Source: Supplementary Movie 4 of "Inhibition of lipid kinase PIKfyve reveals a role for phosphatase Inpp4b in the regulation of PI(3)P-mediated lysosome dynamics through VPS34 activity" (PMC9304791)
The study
The authors use mouse embryonic fibroblasts (MEFs) with or without Inpp4b, a phosphatase that turns PtdIns(3,4)P2 into PtdIns(3)P. They block PIKfyve, the kinase that makes PtdIns(3,5)P2 from PtdIns(3)P, with the drug apilimod, and examine lysosomes.

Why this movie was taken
It is one of four conditions (Inpp4b+/+ or Inpp4b−/−, each with vehicle or apilimod). This one shows live Inpp4b−/− MEFs with 10 nM apilimod. Lysosomes were loaded beforehand with Lucifer Yellow (green), a dye taken up by endocytosis that collects inside them; nothing else is labelled. The caption gives 1 h of apilimod; whether the printed clock starts at drug addition or after that hour is not clear. Single panel, spinning disc confocal, 37 °C, a single z-plane every 20 s for about 15 min. The clock (top right, red) runs from 00:00:00 to 00:15:02. Scale bar 8 µm.

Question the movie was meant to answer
How do the labelled lysosomes behave over 15 min in these cells, and how often, if at all, do they join or split?

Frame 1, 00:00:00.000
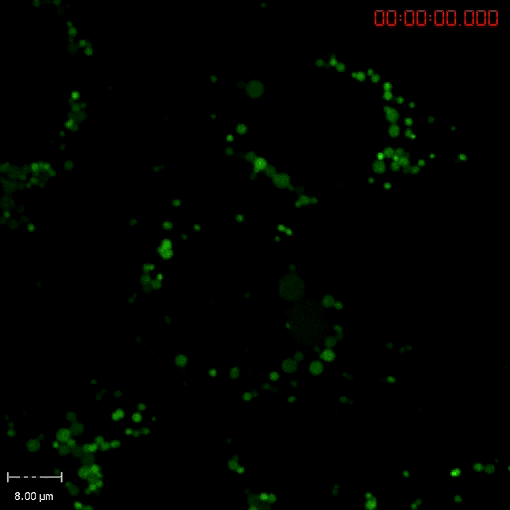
These fibroblasts carry their degradative endpoint as many separate lysosomes, with Lucifer Yellow trapped inside after endocytosis. The dye reports lumen, not membrane, so unloaded compartments are invisible. Lysosomes normally keep their size and number by balancing fusion and kiss-and-run contacts against fission and tubulation, while moving along microtubules. PIKfyve supports this balance by making PtdIns(3,5)P2 from PtdIns(3)P; in other work, blocking it leaves fewer, swollen lysosomes, partly because fission and lysosome reformation are impaired (PMC8610251). Inpp4b can supply PtdIns(3)P for PIKfyve from PtdIns(3,4)P2 (PMC9531306), so the movie asks how lysosomes lacking that source join and split under apilimod.

At the clock's start, the population is mixed. Most lysosomes are still discrete, typically about 1.1 µm across with most between 0.75 and 1.7 µm, and many are packed into chains and clusters that curve around dark areas, probably nuclei. Others are rounded and reach 2–3 µm, and two faint bodies near the centre span roughly 4 and 6 µm. Their weak dye suggests dilution in a swollen lumen, though poor loading or lying out of focus could also explain it. In the companion recording of vehicle-treated cells of the same genotype, lysosomes are typically 0.8 µm and almost none exceed 1.5 µm, so apilimod is the likely cause of the enlargement here, though each recording is a single field. Touching lysosomes may be docked, fusing, dividing or merely overlapping; only following them over time can distinguish these.

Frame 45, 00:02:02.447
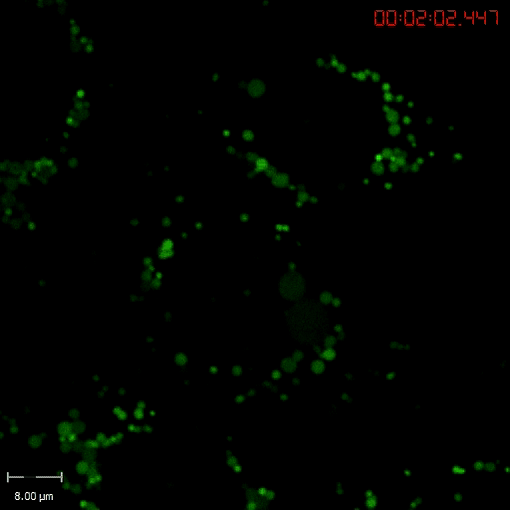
Over these two minutes, the lysosomes mostly jostle within their existing neighbourhoods, and no fusion or fission is clear. Most chains and clusters keep their members, while some lysosomes shift by about 1 µm. That net movement is small for motor-driven transport, which can cover such a distance in seconds, so most are probably tethered, crowded or moving back and forth; 20 s sampling would miss brief runs.

Contact alone is not producing obvious merging. The two large, faint bodies stay side by side without visibly growing or equalising their Lucifer Yellow, and bright lysosomes remain bright beside dim ones, arguing against extensive content mixing, though not against tiny kiss-and-run exchanges. In the lower-left cell, a compact bright doublet turns and stretches into two clearer lobes that still touch. Because it was already two-lobed, this is more likely neighbours rolling into the focal plane than one lysosome dividing.

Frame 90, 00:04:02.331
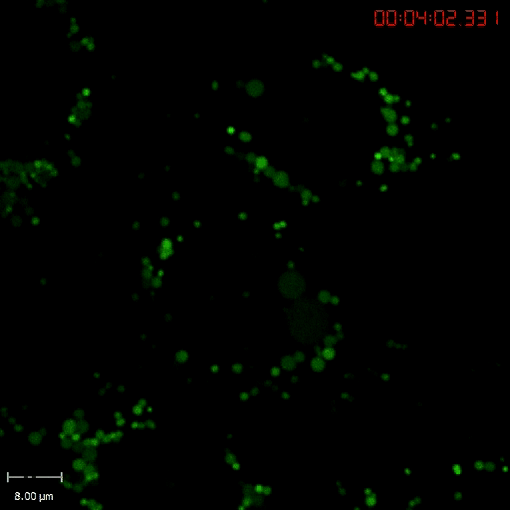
Lysosomes in these Inpp4b−/− cells keep meeting their neighbours, but most contacts still do not become lasting mergers. The clearest test is in the upper part of the central cell. A small, bright lysosome closes on a larger, dimmer one, the two lie side by side from about 2:42 to 3:22, and by 3:42 they have parted. The small one dims during contact and then leaves about 1.5 times brighter than it arrived, while the larger one's Lucifer Yellow does not change. Mixing with a dimmer partner cannot brighten it, so a shift in and out of the focal plane is the likelier reason, and wholesale fusion did not occur. Docking, a brief kiss-and-run or simple passing would all fit.

The best fusion candidate is in the arc of lysosomes in the upper-right cell, where a small lysosome already resting on a larger one sinks into it until they form a single uneven outline. Overlap within the optical section could look the same, so it must stay joined to count. The doublet in the lower-left cell remains two touching lobes, which weakens the case for division. The two huge, dim bodies barely change, so any apilimod swelling is not visibly progressing over these two minutes.

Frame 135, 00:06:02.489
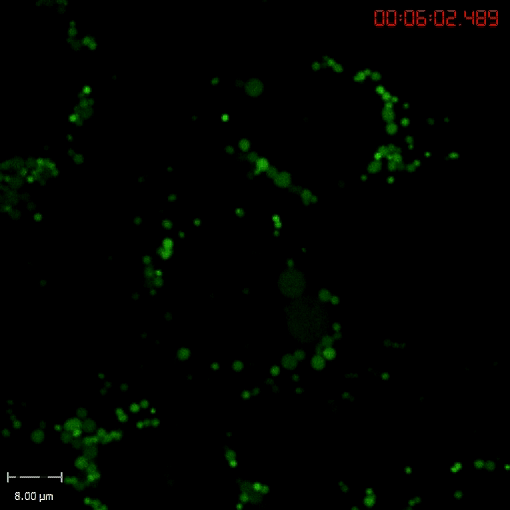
Contacts between these lysosomes still look mostly reversible, and the earlier fusion candidate in the upper-right cell now looks doubtful. Its small partner rolls around the larger lysosome and shows up again as a brighter bump on top. Full fusion should have rounded the pair into one body with even Lucifer Yellow, so docking or overlap fits better, although kiss-and-run remains possible.

In the central cell, the small bright lysosome that had touched a larger, dimmer one keeps moving away, widening the gap from about 2 to 5 µm without losing its brightness. The dimmer lysosome rounds up and settles against the nearby chain. Below the chain, a bright pair and its small companion swivel into a line within 40 s and then stay together, probably tethered to each other or to shared microtubules.

At the chain's lower end, one lobe tucks into its neighbour, a new but unproven fusion candidate. The two huge, dim bodies hold their size.

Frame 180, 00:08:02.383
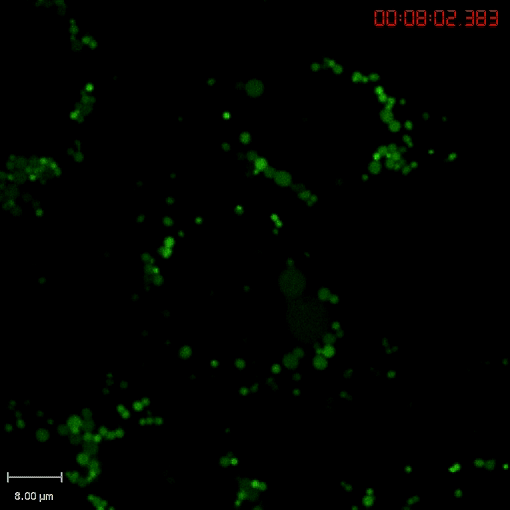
The lysosomes keep trading neighbours while holding on to their own contents, so contact here is still far more common than proven fusion. The candidate at the lower end of the central chain now fails: its lobes separate into a small cluster of about three bodies. In the upper-right arc, the bright bump stands further off the larger lysosome, again favouring docking or overlap. The rounded lysosome above the chain did not stay settled, moving about 1 µm away with its size and dye unchanged. A lone lysosome below the upper-right cluster moves up and docks on its lower margin by about 6:42, where it stays traceable as its own small bump.

In the bottom cell, a bright–dim pair swings through about 80° within a minute yet keeps its unequal Lucifer Yellow, probably two tethered lysosomes turning together.

The most unusual contact is in the left-hand cell. A small, separate, round lysosome stretches by 7:42 into a tapered tail over 1 µm long, and by 8:02 a thin strand joins it to a larger lysosome, which does not change. The small one was separate beforehand, so this looks like a tubule reaching a neighbour rather than fission. A brief luminal connection is possible, but the two held nearly equal dye, so mixing would not show. The two huge bodies are unchanged.

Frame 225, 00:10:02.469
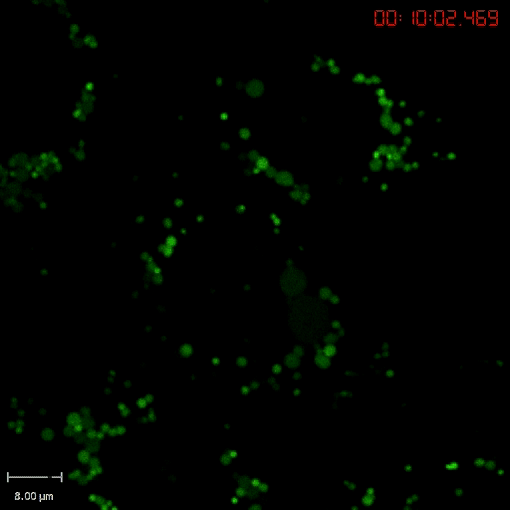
Individual lysosomes can still leave a crowd, so docking in these cells remains reversible and their transport is not blocked. A small lysosome at the lower edge of the upper-right cluster pulls free after about 9:00 and ends about 2.7 µm away a minute later. It leaves from the spot where the lone lysosome had docked more than two minutes earlier and carries much the same Lucifer Yellow, so it is almost certainly the same one, released without measurable content mixing, rather than a fission product.

On the left, the stretched lysosome rounds up again by 8:42 and regains its brightness, leaving a short stub on the larger lysosome before settling beside it with only a narrow neck between them. This looks like a tubule that shortened and drew the two together. Transient fusion with recovery is possible; scission is not needed to explain it.

The central chain's lower end packs more tightly, yet its members stay individually visible. In the lower-left cell, a row of three appears to become a bent group, but mainly because its inner member fades, probably out of the focal plane, while a faint companion rests on the other end. The bottom cell's bright–dim pair swivels again, by 30–40°, with its unequal dye intact, consistent with flexible tethering. The two huge bodies neither swell nor shrink.

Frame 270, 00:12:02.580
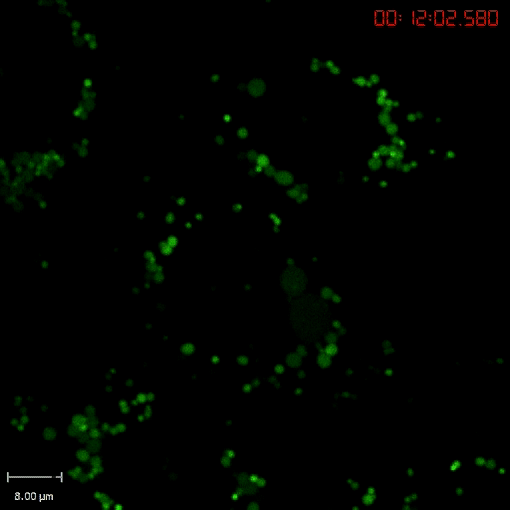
Lysosomes in the upper-right cell are linking up with neighbours while still failing to show convincing content mixing. By about 11:20, small lysosomes have moved roughly 1 µm into the gap between the arc and the cluster below, bridging the two. A bright spot appears among them between 11:02 and 11:22, far brighter than anything there before; no dimmer neighbour could have supplied that much dye by fusing, so a bright lysosome has probably entered the focal plane. Two more beside the arc come into contact and keep a twofold difference in Lucifer Yellow, and a small lone one draws in against the arc near the end. This looks like local transport followed by docking. The lysosome that broke away earlier stays free.

In the lower-left cell, a small lysosome emerges between the bent row and the bright lysosome above it at about 11:02 and slides around to that lysosome's other side by 11:42, remaining dimmer than its new neighbour. The row's faded member also returns, so it had not been lost to fusion.

On the left of the central cell, a bright group of about three now looks like two rounded lobes. One member may have fused, but it could equally have rolled behind its neighbour, so this is only a new candidate. The bottom cell's bright–dim pair turns again without equalising, and the two huge bodies hold their size.

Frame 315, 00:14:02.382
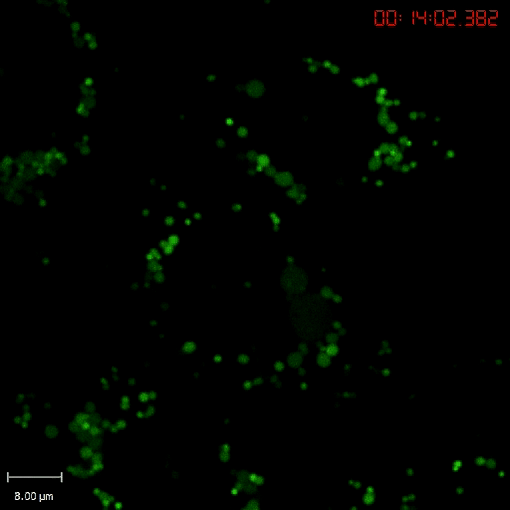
The strongest fusion candidate of the last interval fails: the bright group left of the central cell again resolves into three lobes, so its missing member had probably rolled out of view behind a neighbour. The links in the upper-right cell are also loosening. The small lysosomes bridging the arc and the cluster swing outward by about 1 µm and the gap reopens, while the small one docked against the arc stays there.

Transport still works. In the lower-left cell, a small lysosome between a doublet and its bright neighbour is gone by 13:22, when a similar, slightly elongated body appears beyond the doublet. That body travels another 2–3 µm by 14:02, consistent with a microtubule run, although 20 s sampling leaves its identity uncertain and a fission fragment possible.

The bottom cell's bright–dim pair turns upright with its Lucifer Yellow still unequal, and the two huge bodies hold their size. Over 14 min, docking and release greatly outnumber any convincing fusion or fission.

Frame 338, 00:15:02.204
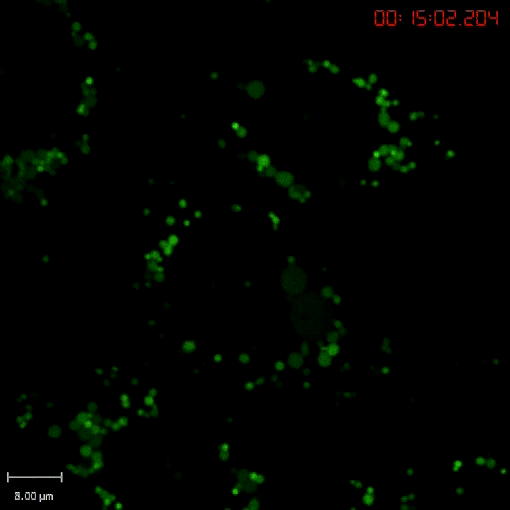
These lysosomes end the movie still making contacts that do not visibly mix their contents. Above the central chain, the small bright lysosome comes back to the larger, dimmer one it met and left around 3 min. It closes about 1.2 µm between 14:22 and 14:42, when the two are already touching, and overlaps its partner's edge by 15:02 while staying about twice as bright. That fits renewed docking, with kiss-and-run or overlap possible; the movie stops too soon to exclude later fusion.

In the lower-left cell, a doublet pivots upright by 14:42 and meets the pair below, forming a bent row whose members stay distinct, as expected of flexibly tethered neighbours. The lobes at the lower end of the central chain spread slightly without merging, and the two huge bodies remain unchanged.

Across 15 min, I find no unambiguous lasting fusion or fission, and the typical lysosome diameter stays near 1.1 µm. Any apilimod-driven enlargement probably arose before recording or progresses too slowly to see, but brief or out-of-plane events would be missed, and this recording alone cannot assign a role to Inpp4b.

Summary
Fibroblast lysosomes are motile compartments whose size and number reflect fusion and kiss-and-run balanced by fission and tubulation. PIKfyve inhibition elsewhere tips this toward fewer, larger lysosomes. In these Inpp4b−/− cells under apilimod, the population is already mixed at 0:00: typically 1.1 µm across, some lysosomes of 2–3 µm, and two dim bodies of about 4 and 6 µm. For 15 min, the lysosomes mostly jostle locally, dock and release, with a typical net shift of 0.4 µm in 2 min. A bright lysosome touches a larger, dimmer one at 2:42–3:22, is over 4 µm away at 8:02, and touches it again from 14:42, still unequal in Lucifer Yellow. The upper-right fusion candidate loses support by 6–8 min, and the one left of the central cell re-resolves by 12:42. One lysosome docks on a cluster near 6:42 and leaves after 9:00; another probably runs about 5 µm between 13:02 and 14:02. A small lysosome sends a strand to a larger one at 7:42–8:22, then rounds up beside it. Typical size and the two huge bodies do not change, so any apilimod enlargement probably came earlier or is slow.

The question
The movie answers this partly. The labelled lysosomes move mainly back and forth within clusters, contact neighbours often, and sometimes travel several micrometres. I could confirm no lasting fusion and no fission, although I did not count every contact. The strand at 8:02 is the best candidate for a brief luminal connection, but its partners held similar dye, so mixing would not show. The packed lower end of the central chain remains partly unresolved. A single plane every 20 s misses brief or out-of-plane events; tubule budding and separation can take only seconds (PMC9531306). Frequent spinning-disc exposure can itself arrest enlargement during PIKfyve inhibition (PMC8610251), so imaging may also suppress fusion here. In the companion fields, lysosomes are typically 0.8 µm in vehicle-treated Inpp4b−/− cells and 0.9 µm in apilimod-treated Inpp4b+/+ cells. This points to apilimod enlarging lysosomes even without Inpp4b, but one field per condition cannot rank the genotypes or show altered fusion and fission rates.

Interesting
First, touching lysosomes stay unequal in dye. The bottom cell's bright–dim pair swivels together yet remains mismatched from 0:00 to 15:02. This suggests tethering without full fusion; I am fairly sure of the persistent contrast, less of the tether. Loading two dyes sequentially, with a LAMP1 membrane marker and faster 3D imaging, would test content mixing; photobleaching one partner would reveal small exchanges.

Second, the two huge dim bodies lie together in one cell and stay stable. They may be swollen lysosomes with diluted contents, or vacuoles of another identity, such as enlarged endosomes. Their stability is clear, their identity is a guess. LAMP1, EEA1 and pH probes, followed from before drug addition, would separate these.

Third, the longest excursions belong to small lysosomes: well-isolated ones under 1 µm shift by up to 4 µm in 2 min, against 1.3 µm for those above 1.7 µm. Typical shifts are similar at most sizes, so size may limit rare long runs more than everyday jostling. Crowding or weaker motor attachment could contribute. My confidence is low to moderate, because only six large isolated lysosomes could be followed. Size-binned tracking at sub-second intervals, with and without nocodazole, would test it.

